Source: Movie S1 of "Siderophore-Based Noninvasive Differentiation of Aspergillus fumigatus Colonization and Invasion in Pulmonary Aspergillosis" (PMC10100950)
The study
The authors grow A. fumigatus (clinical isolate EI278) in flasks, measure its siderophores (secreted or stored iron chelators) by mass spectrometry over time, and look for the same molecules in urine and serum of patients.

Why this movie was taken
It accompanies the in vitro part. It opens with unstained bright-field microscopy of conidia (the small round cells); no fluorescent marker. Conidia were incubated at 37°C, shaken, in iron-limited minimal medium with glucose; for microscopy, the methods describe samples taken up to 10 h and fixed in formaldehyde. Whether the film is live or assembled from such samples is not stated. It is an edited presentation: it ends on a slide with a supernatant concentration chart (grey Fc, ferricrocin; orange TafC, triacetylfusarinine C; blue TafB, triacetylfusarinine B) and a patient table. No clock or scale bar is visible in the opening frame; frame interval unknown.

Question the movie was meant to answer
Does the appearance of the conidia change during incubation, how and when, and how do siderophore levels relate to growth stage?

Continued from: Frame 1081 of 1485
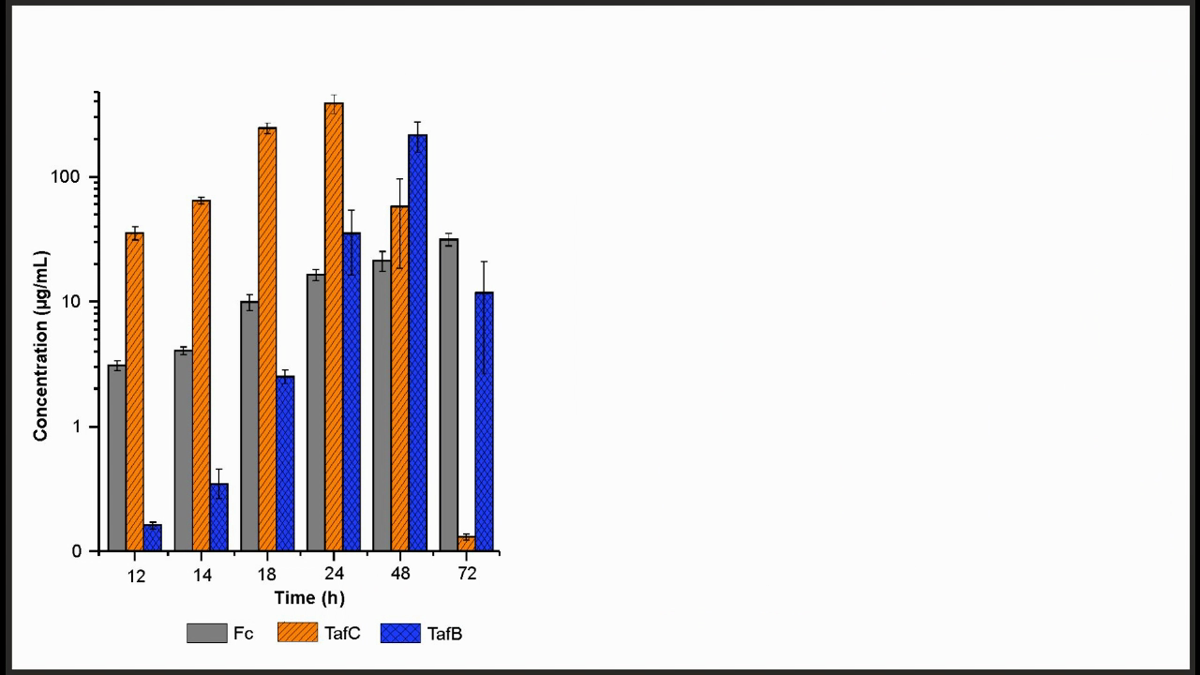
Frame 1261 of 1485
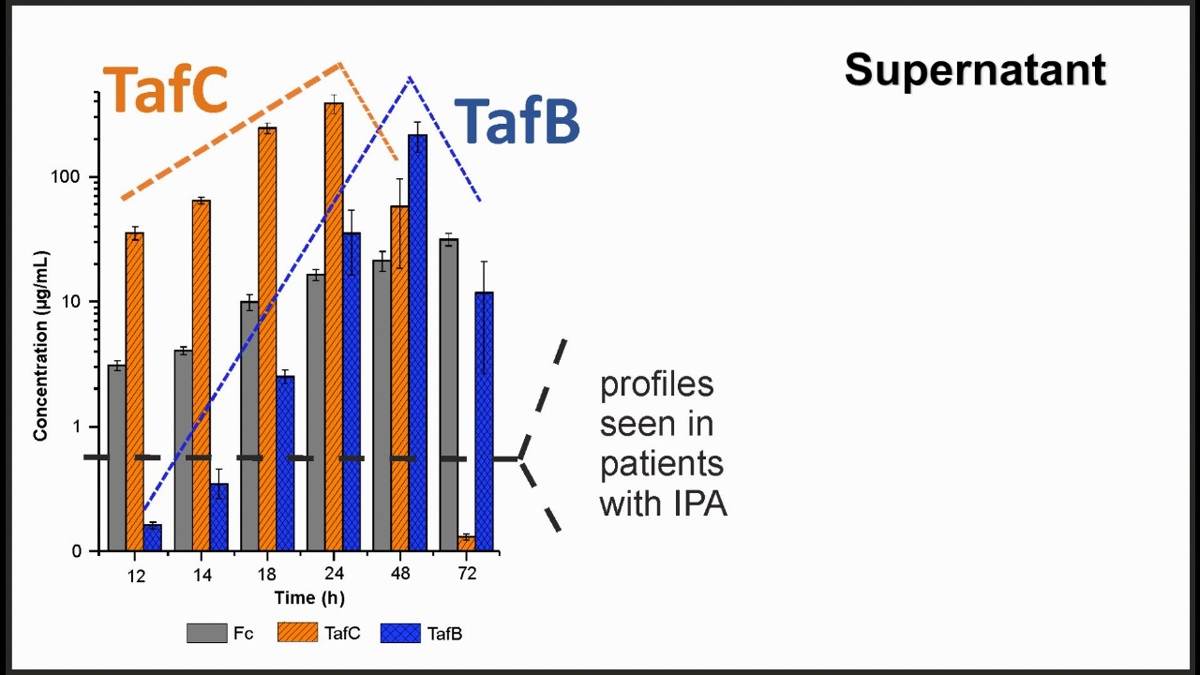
The fungus changes its released siderophore mixture as the culture ages, and the authors now propose that patients with invasive pulmonary aspergillosis (IPA) show comparable mixtures. The data are unchanged, but the "Supernatant" label confirms that these pools are extracellular, and the trend lines mark TafB peaking after TafC. TafB already rises while TafC is still accumulating, so hydrolysis probably begins early and secretion outpaces it until about 24 h. From 24 to 48 h TafC falls by roughly 330 µg/mL while TafB gains only about 180, so some is taken up or degraded further.

The added dashed line, just below 1 µg/mL, is unexplained. If it is a detection cutoff, TafC would appear without TafB at 12 and 14 h, both from 18 to 48 h, and TafB without TafC at 72 h. The mixture could therefore hint at fungal age, but in a patient, lesions of mixed age, host iron supply and kidney clearance could also alter it. No patient data are shown yet.

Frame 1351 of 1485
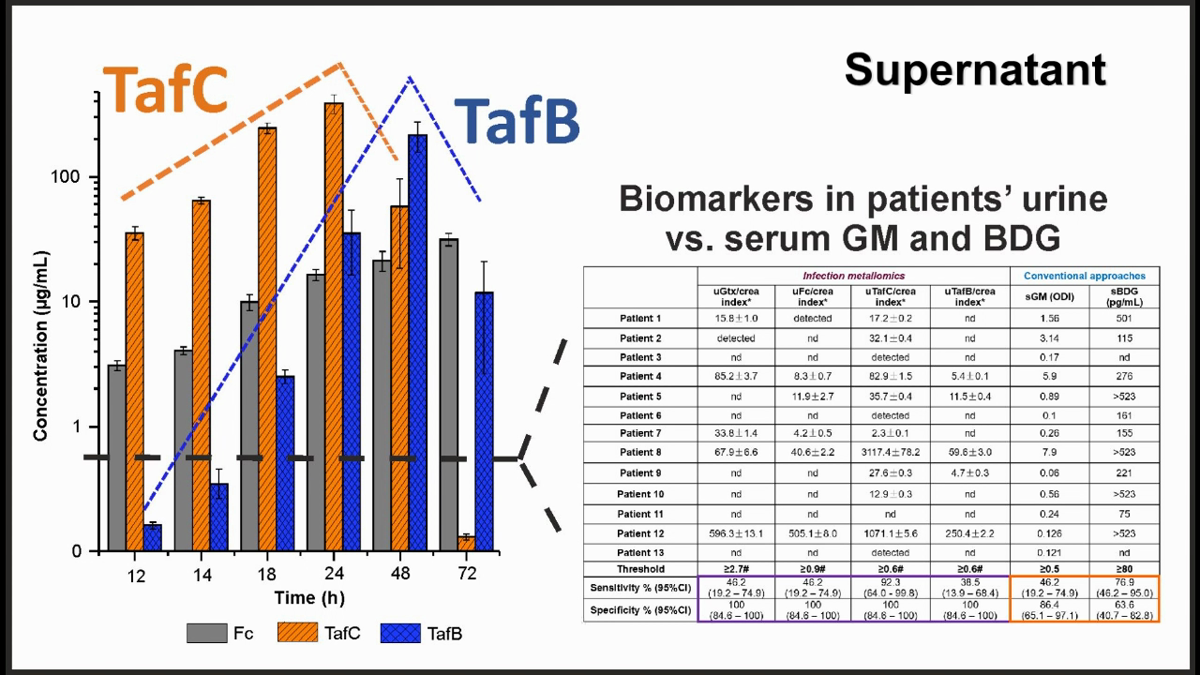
In infected patients the fungus appears to release enough triacetylfusarinine C (TafC) for it to reach the urine: the new table finds it in 12 of 13, three only as "detected". This fits iron starvation in the host driving secretion, and TafC is probably small enough to be filtered by the kidney.

Seven patients show TafC without triacetylfusarinine B (TafB), five show both, and none shows TafB alone. Where both occur, TafC is higher, more like the 12–24 h cultures than the late ones, perhaps because living hyphae keep replenishing it. Patient 7, however, has more ferricrocin than TafC and no TafB, unlike any culture time, so host clearance or differing index scales probably reshape the mixture.

Patient 12 has abundant TafC but serum galactomannan (GM) below threshold, suggesting that siderophore release and wall-polysaccharide shedding reach body fluids differently. The table gives no infection times, so fungal age remains a guess.

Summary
*Aspergillus fumigatus* conidia wake, swell, polarise and become mycelium in iron-poor medium. Each caption appears over a still field, so changes are inferred between samples. Conidia are compact at 0 h and barely different at 3 h. By 5 h some have swollen nearly evenly, probably as turgor stretches a wall being rebuilt all around. The first short germ tubes appear at 6 h and more at 7 h. Tip growth then yields young hyphae at 8 h, a mat at 9 h and a dense hyphal network at 10 h, with possible but uncertain branches. Some conidia remain small throughout.

The charts suggest that iron handling follows growth. Stored hydroxyferricrocin falls first but never disappears, ferricrocin appears at 5 h, fusarinine C at 6 h, TafC at 8 h and TafB at 9 h. In the supernatant, TafC peaks at 24 h and TafB at 48 h, probably because TafC is hydrolysed, while ferricrocin rises to 72 h. In the patient table, TafC is found in the urine of 12 of 13.

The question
Yes, appearance changes: dormant spheres (163), little change at 3 h (244), swelling at 5 h (271, 343), first tubes at 6 h (361), more at 7 h (451), hyphae at 8–9 h (541, 631) and mycelium at 10 h (721, 805). The movie answers this part clearly as a sequence of stages, but gives no growth rates.

It answers the siderophore part partly. Ferricrocin accompanies swelling, and TafC follows the first tubes (811, 913); TafC then gives way to TafB in the medium (1081, 1261). The early chart does not name its compartment, populations are asynchronous, and no images match 12–72 h. The link is therefore correlation in time, not shown cause.

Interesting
Conidia about as small as dormant ones persist beside hyphae through 10 h, even at exposed margins. They may be a slow-waking reserve, or simply immature or dead, and could hold some of the hydroxyferricrocin still measured at 10 h. Persistence is fairly certain; the cause is not. The still tinier dark bodies at 8 h are smaller than dormant conidia and should not be counted as slow wakers. Live single-cell imaging with viability dye, with and without added iron, would separate these.

Ferricrocin rises by 5–6 h, exceeding all the hydroxyferricrocin lost by 6 h, before TafC is detected. It may serve germinating cells both as an internal carrier and as an early secreted scavenger, with TafC taking over in hyphae; in other work germlings release ferricrocin about four hours before TafC (PMC10269809). I am moderately sure of the order here, though detection limits could distort it. Separate cell and medium measurements, plus germination timing in *sidC*, *sit1* and *sidG* mutants, would test it.

From 24 to 48 h, TafC falls by more than TafB rises. Hydrolysis plus uptake or further breakdown is likely, but the share of each is unknown. Isotope-labelled TafC, followed in spent medium and in wild-type and *estB*-mutant cultures, could trace it. Using the ratio to age an infection remains a guess.

